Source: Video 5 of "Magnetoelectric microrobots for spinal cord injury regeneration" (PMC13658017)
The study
The authors make "NPCbots", human iPSC-derived neural progenitor cells carrying magnetoelectric cobalt ferrite–barium titanate nanoparticles, and test magnetic navigation and alternating-field stimulation in culture, zebrafish and mice.

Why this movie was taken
It belongs to the tests of magnetic guidance in living animals. Stereomicroscope view of the pericardial region of a zebrafish larva under a 50 mT magnetic field with a 700 mT/m field gradient. The methods for in vivo manipulation describe 2-day-old kdrl:mCherry embryos (blood vessels red), NPCbots pre-labelled with a green live dye and injected into the duct of Cuvier, then embedding in agarose; the caption does not repeat line, age, injection site or colours, so these are likely but not confirmed here. Grey appears to be transmitted light. Single panel after a title card. Played at 2× real time; no clock. Printed scale bar 4 µm. The field direction over time is not given.

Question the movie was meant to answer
Do labelled NPCbots in the pericardial cavity change position while the magnetic field is applied, and if so, how?

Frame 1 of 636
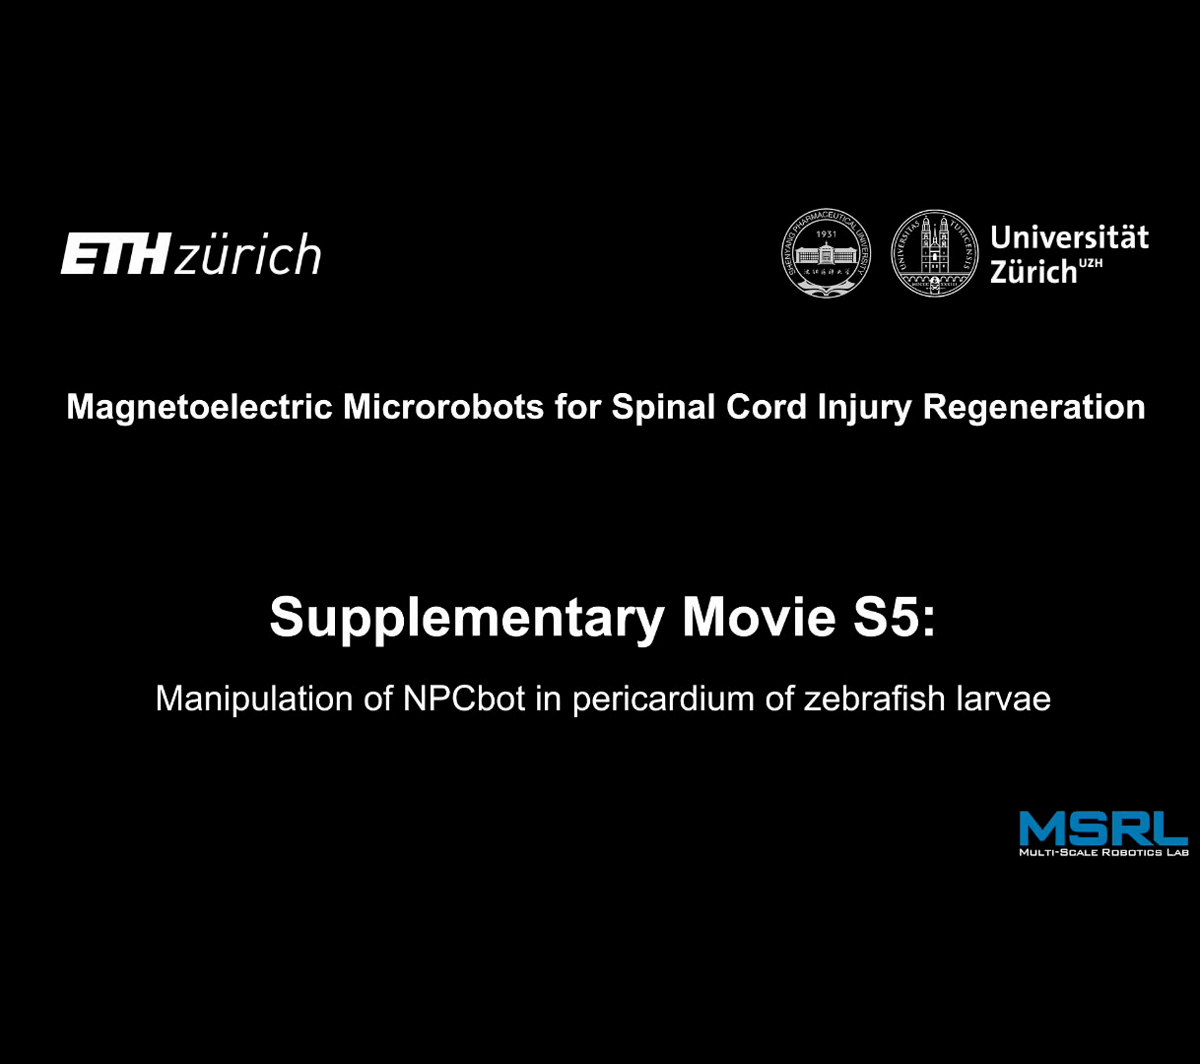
The system is a human cell placed inside a living fish. NPCbots are neural progenitors derived from human iPSCs that carry cobalt ferrite–barium titanate nanoparticles. The ferrite core is magnetic, so a field gradient can pull on the particles and drag the whole cell, while the uniform part of the field mainly aligns their moments. The cell itself need not crawl: progenitors migrating on their own typically cover micrometres per minute at most, so movement over seconds would have to come from outside forces.

The host site is the pericardial cavity, a thin-walled, fluid-filled sac around the larval heart. It normally lubricates the beating heart, and because it lies outside the bloodstream, a cell there escapes being swept along by circulation. It is not still, though, since each heartbeat displaces the fluid and can rock anything suspended in it. The test is therefore whether the cells make net, directed displacement beyond that rhythmic motion, against fluid drag and any adhesion to the sac wall. Heartbeat, drift or whole-larva movement could mimic steering, especially as the field direction over time is not given.

Only the title card, naming NPCbot manipulation in the pericardium, is showing, so the state of cells and heart is still unknown.

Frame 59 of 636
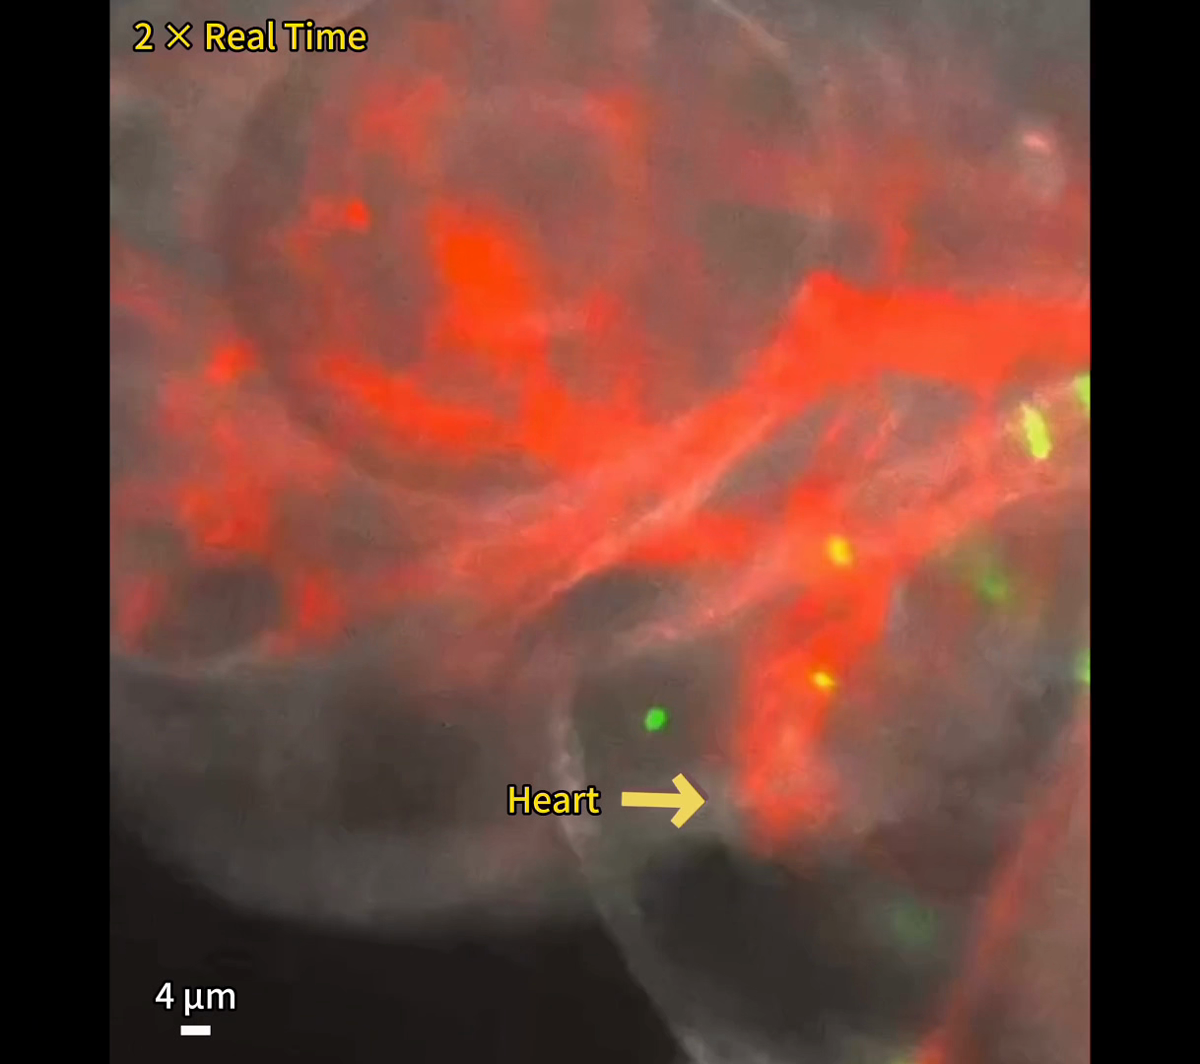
The larva now gives the NPCbots a real anatomical setting. One compact labelled cell sits in the clear space between the pericardial wall and the heart, where fluid would leave it free to be pulled. Two more overlap the heart and its connecting vessels, and others lie farther back, some blurred and so at other depths. The vascular signal, probably kdrl:mCherry in endothelium, outlines the endocardial lining of the heart as well as vessels around the eye.

In this flattened view, an overlapping cell could be inside the heart, on its surface or above it. That matters because injection into the duct of Cuvier would put cells into venous blood; those in the cavity may have leaked out during injection.

The printed scale makes the eye under 100 µm wide and the free cell about 3 µm. Both are several-fold too small for a larval eye and a neural progenitor, so speeds based on it would be unreliable. This first live view cannot yet show movement.

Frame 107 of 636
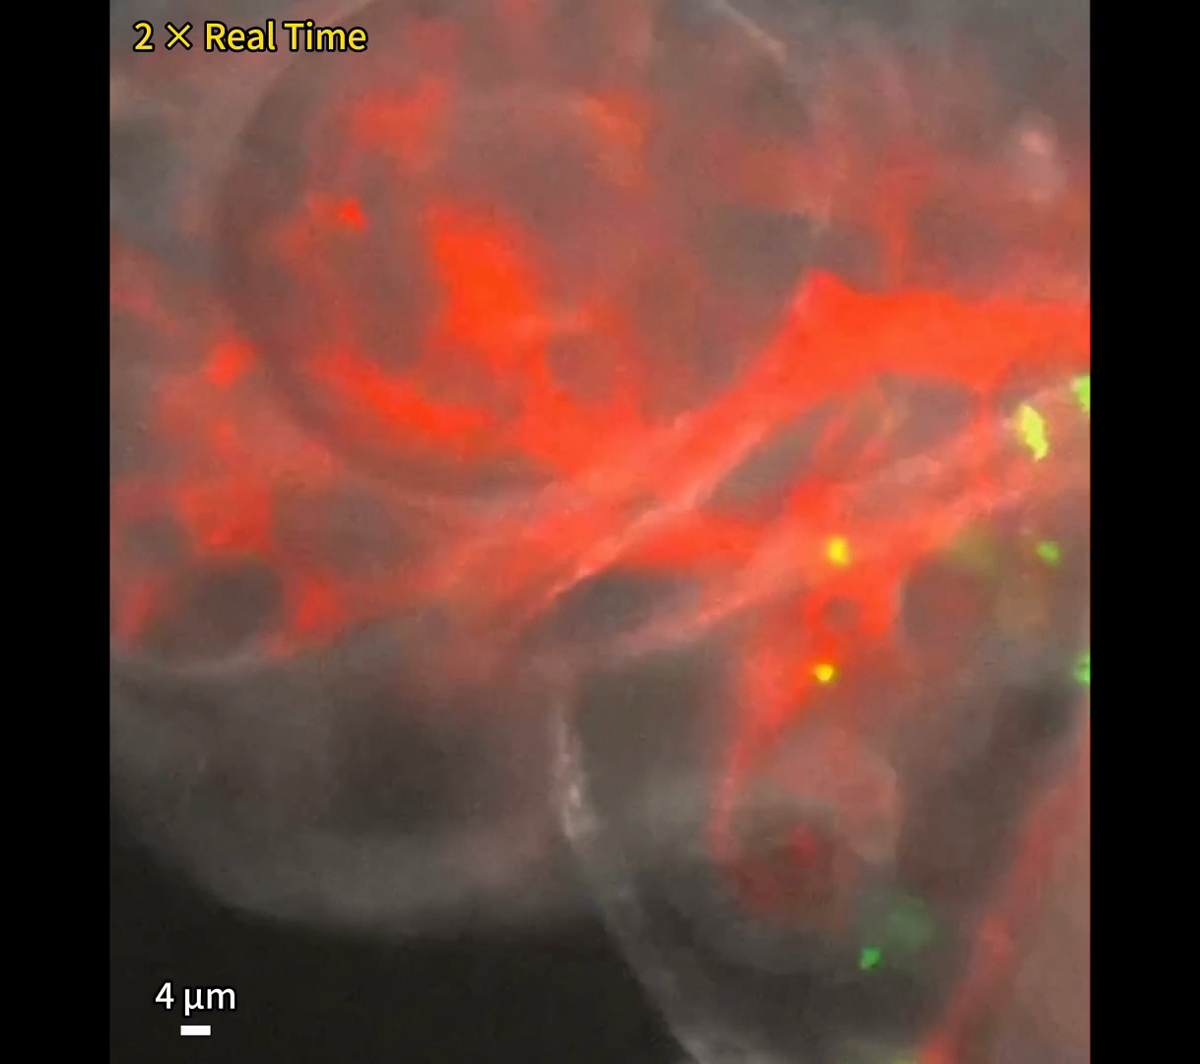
At least two NPCbots are loose and moving fast around the heart, while others stay held in place. The cell in front of the heart leaves that space, and compact cells then appear behind the heart, in front of it, over the chamber and finally below it. Their identities cannot be followed through these jumps, but changes this large within seconds rule out crawling.

The heart is beating. Its chamber, probably the ventricle, goes from a narrow, dense column to a rounded, filled sac and back. Filling stretches the endocardium and thins its signal. The beat also stirs the pericardial fluid, so magnetic pulling and flow could both carry the cells, and no single direction yet separates them.

The eye and main vessels hold still, so whole-larva movement cannot explain this. The two NPCbots overlapping the heart and vessels barely shift, probably because they are adhered or wedged in tissue that resists the magnetic force.

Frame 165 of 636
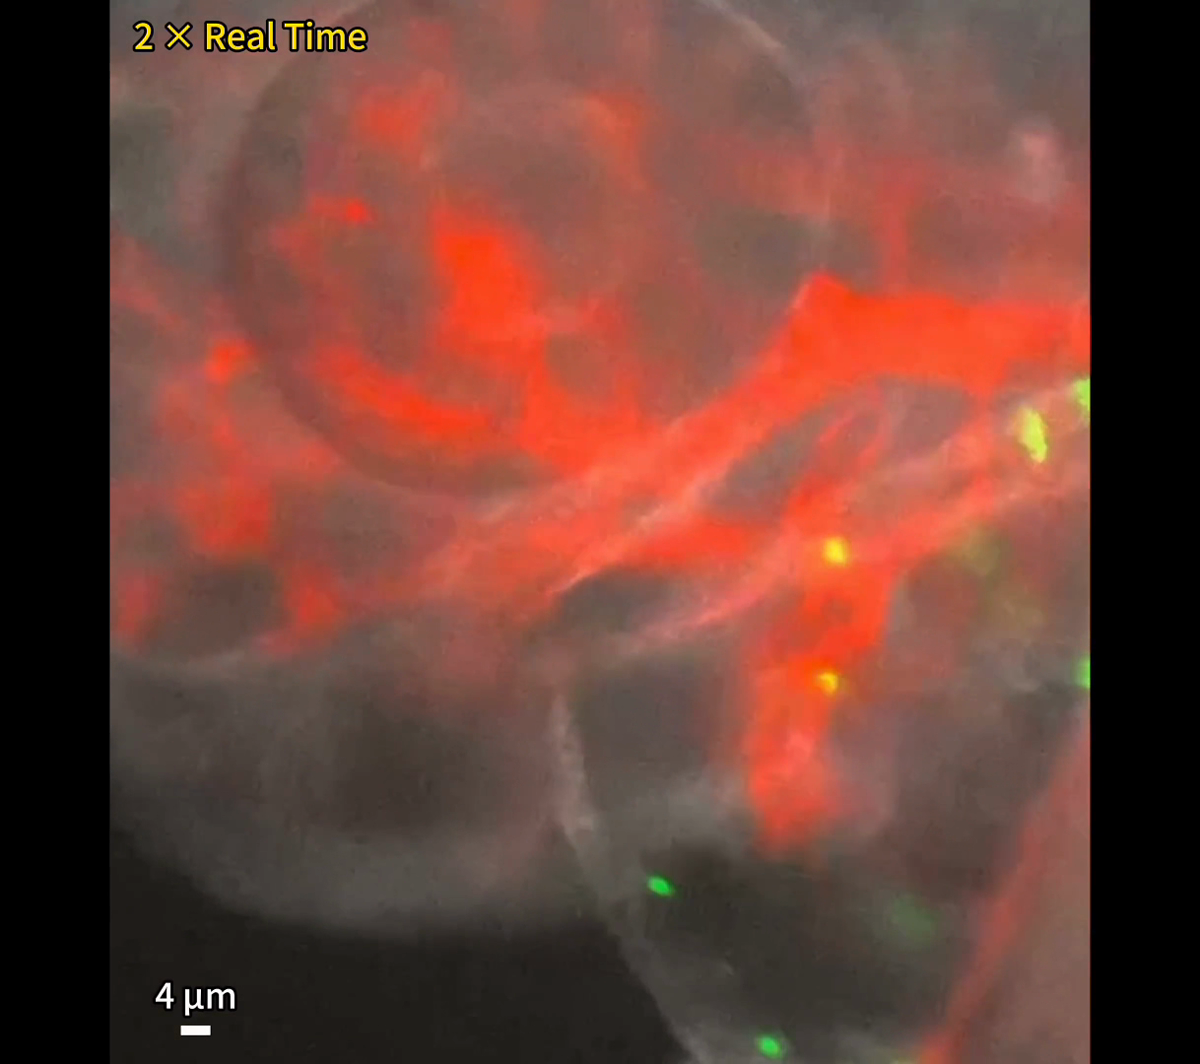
The free NPCbots keep travelling around the heart rather than settling against one wall, but they also pause. The cell beneath the ventricle's tip slides forward and back, and blurred cells turn up in front of the tip and behind it. Then one sharp cell sits high in front of the heart while another overlaps the heart's base. Both stay put over several successive images as the ventricle goes from narrow to fully rounded, before both sites empty and two sharp cells lie lower in the cavity, probably the same pair. The sites ring the chamber, which favours suspension in pericardial fluid over transport in blood, and the blurring suggests that the cells also move in depth.

A static gradient pull alone should collect cells on one side, so this redistribution fits either a changing field direction or stirring by the heart. The pause matters for what follows: a cell can hold its place beside a beating ventricle with no field marked, whether because an unmarked field holds it or because the fluid there is sheltered.

The ventricle ends contracted, its endocardium gathered into a dense column. The lower held NPCbot shifts slightly while the upper one stays put, so the lower is probably attached to moving heart wall.

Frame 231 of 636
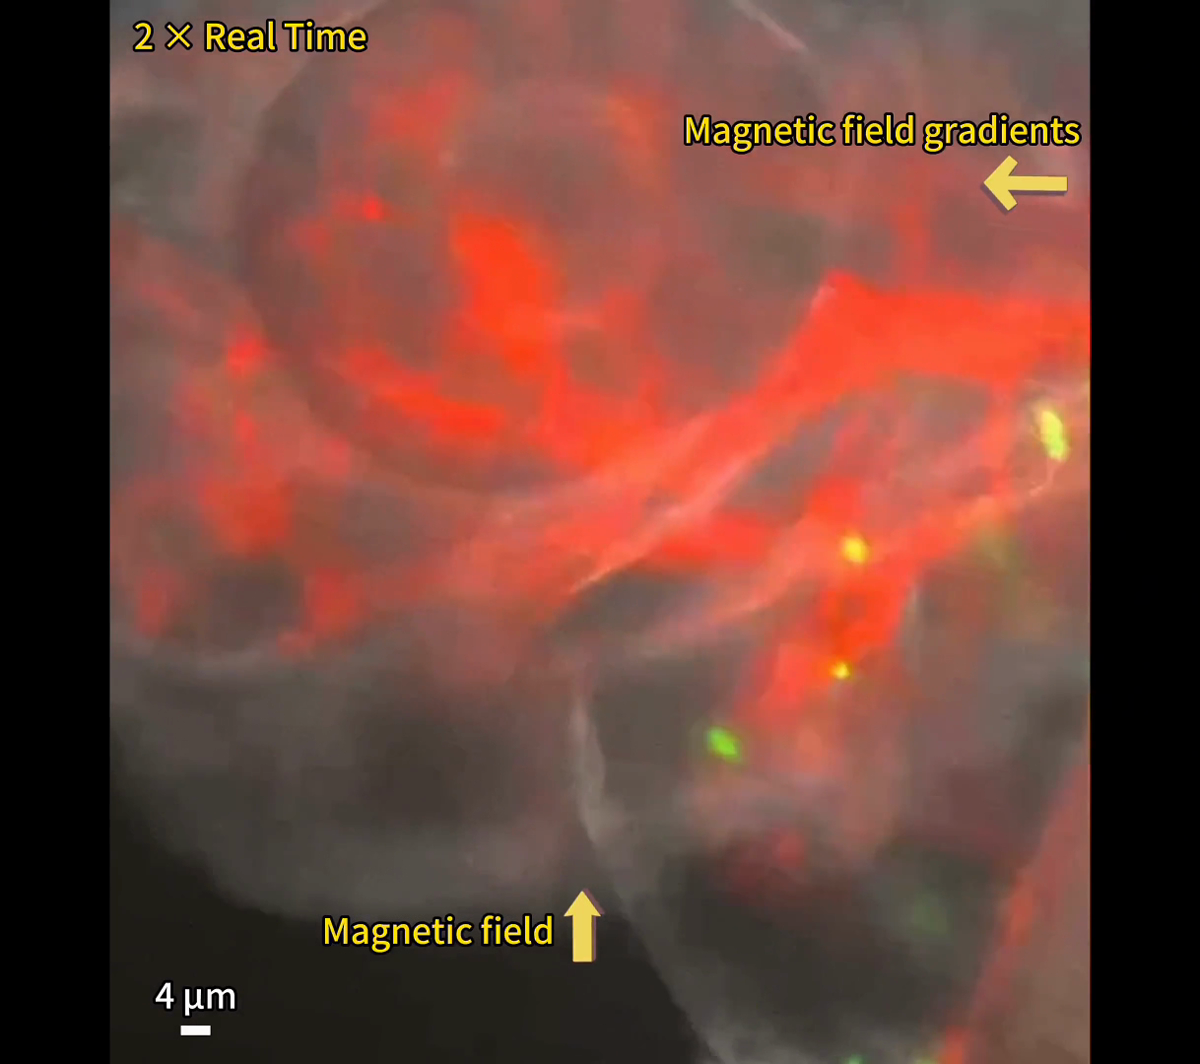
The two circled NPCbots low in the pericardial cavity draw together and are then replaced by a single larger labelled body high in front of the heart, so they have probably joined. For most of this interval the movie is paused for labelling, with cells and ventricle both frozen, so that stillness does not mean the cells adhered. When motion resumes, with the first field marking pointing dorsally, both cells have shifted dorsally and headward and the gap between them has shrunk by about a third. In the next image neither is left at its low site. The body in front of the heart carries about twice the label signal of either cell, while the held NPCbots are no brighter, so exposure does not explain it. Magnetised neighbours attract one another, which would pull two suspended cells into a pair, although one larger cell arriving from another depth remains possible.

The body lies mostly dorsal of the circled site, along the marked field, and only slightly headward along the marked gradient, while the ventricle's tip widens and pales as it fills. Flow from the heart could have helped lift it.

The eye and vessels also shift together by less than one cell length tailward, far too little to explain the rise. The labelled signal at the cavity floor is a separate cell, cut by the edge of view.

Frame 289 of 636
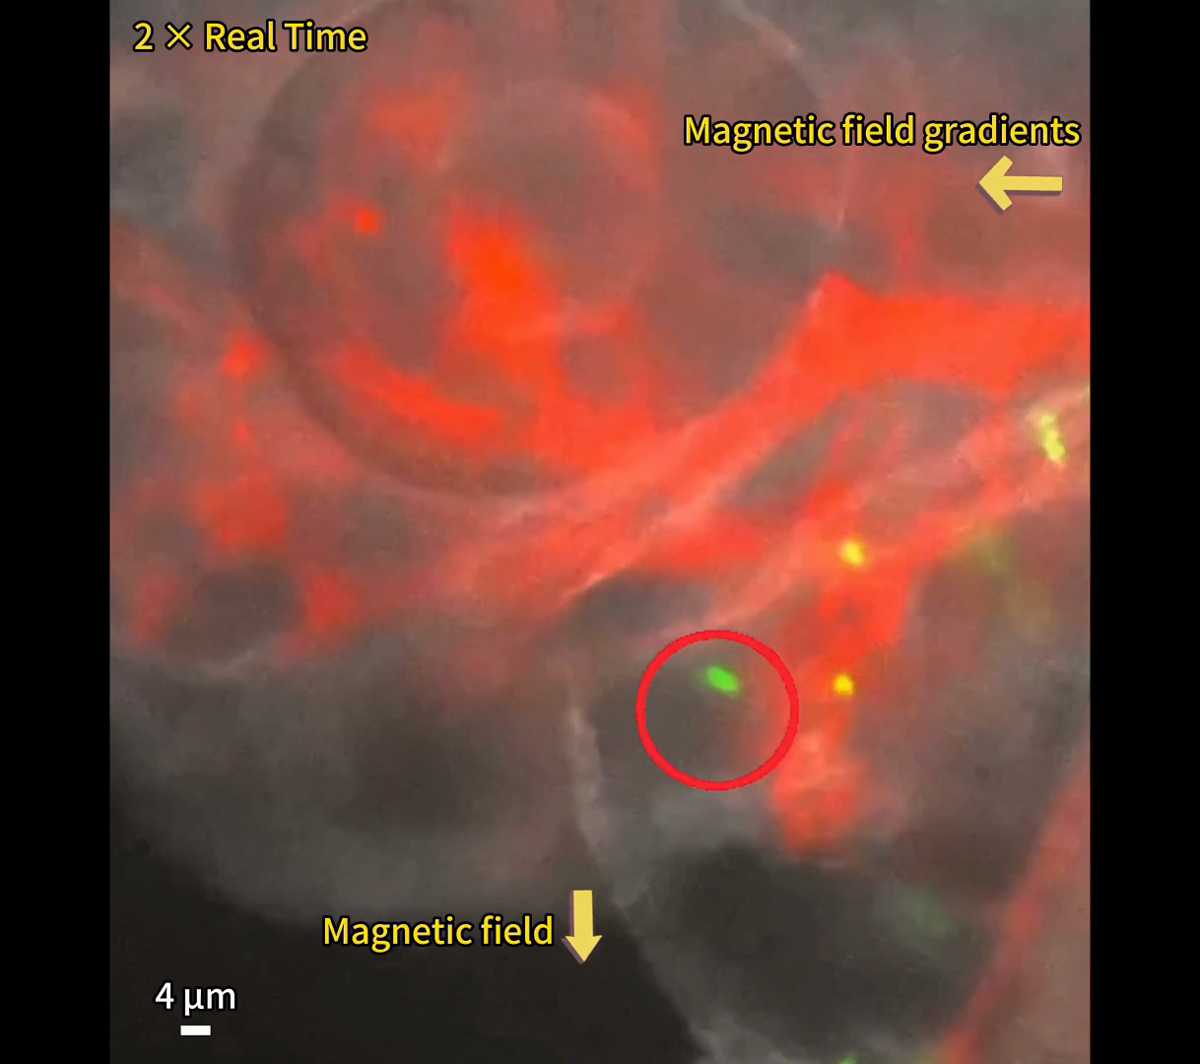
The circled labelled body in front of the heart, probably the two joined NPCbots, moves dorsally along the marked field for about two more cell lengths and then holds. The rise is early and almost straight, with hardly any shift headward along the marked gradient. It then stays within a fraction of its own length through seven successive images in which the ventricle appears contracted, filled and contracted again. New images arrive only about every six frames and may fall in different heartbeats, so this does not follow single beats, but the repeated return to one place weakens my suggestion that cardiac flow alone lifted it. A magnetic pull balanced by drag or a tissue boundary could hold it, but so could sheltered fluid, lodging or adhesion near the cavity roof. Its elongated outline wobbles in tilt without lining up with the field, so it is not rigidly fixed.

The lower held NPCbot sits more ventrally when the ventricle is contracted, supporting attachment to heart wall.

The marked field has just reversed, in the same image, so no response could be visible yet. A descent now would be stronger evidence for steering than the rise.

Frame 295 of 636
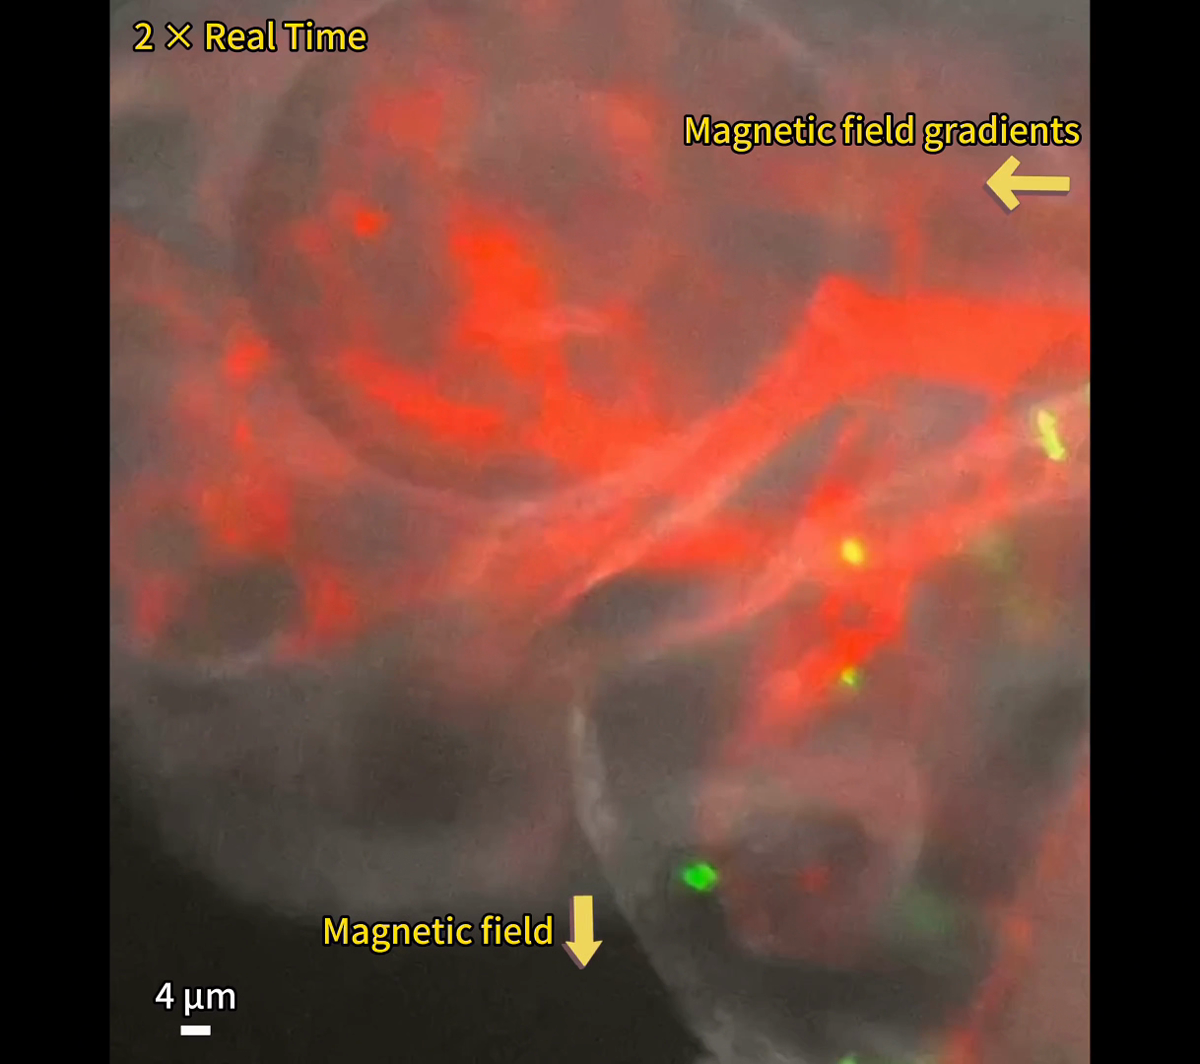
The circled pair of NPCbots drops from near the cavity roof to beside the ventricle's filled tip, several cell lengths away, in the first new image after the marked field reverses. It drifts only slightly headward along the marked gradient.

The drop shows that the pair had not adhered firmly, and it strengthens the case for steering because it had held its place through several images while the ventricle changed shape. It also coincides with the ventricle going from contracted to filled, which displaces pericardial fluid, so flow may have contributed. Reversing the field could reverse the pull even if the marked gradient stays fixed: magnetic force depends on the moment and the gradient together, so turning the moment redirects it (PMC8895130). If the particles' moments follow the field, the force in a fixed gradient flips; if they stayed put, it would not.

The labelled body now looks broader and shorter for its width, probably because it has rotated so that the two cells are seen side by side, though a change in depth could also widen it. The lower held NPCbot shifts slightly dorsally with filling, again as expected for attachment to heart wall.

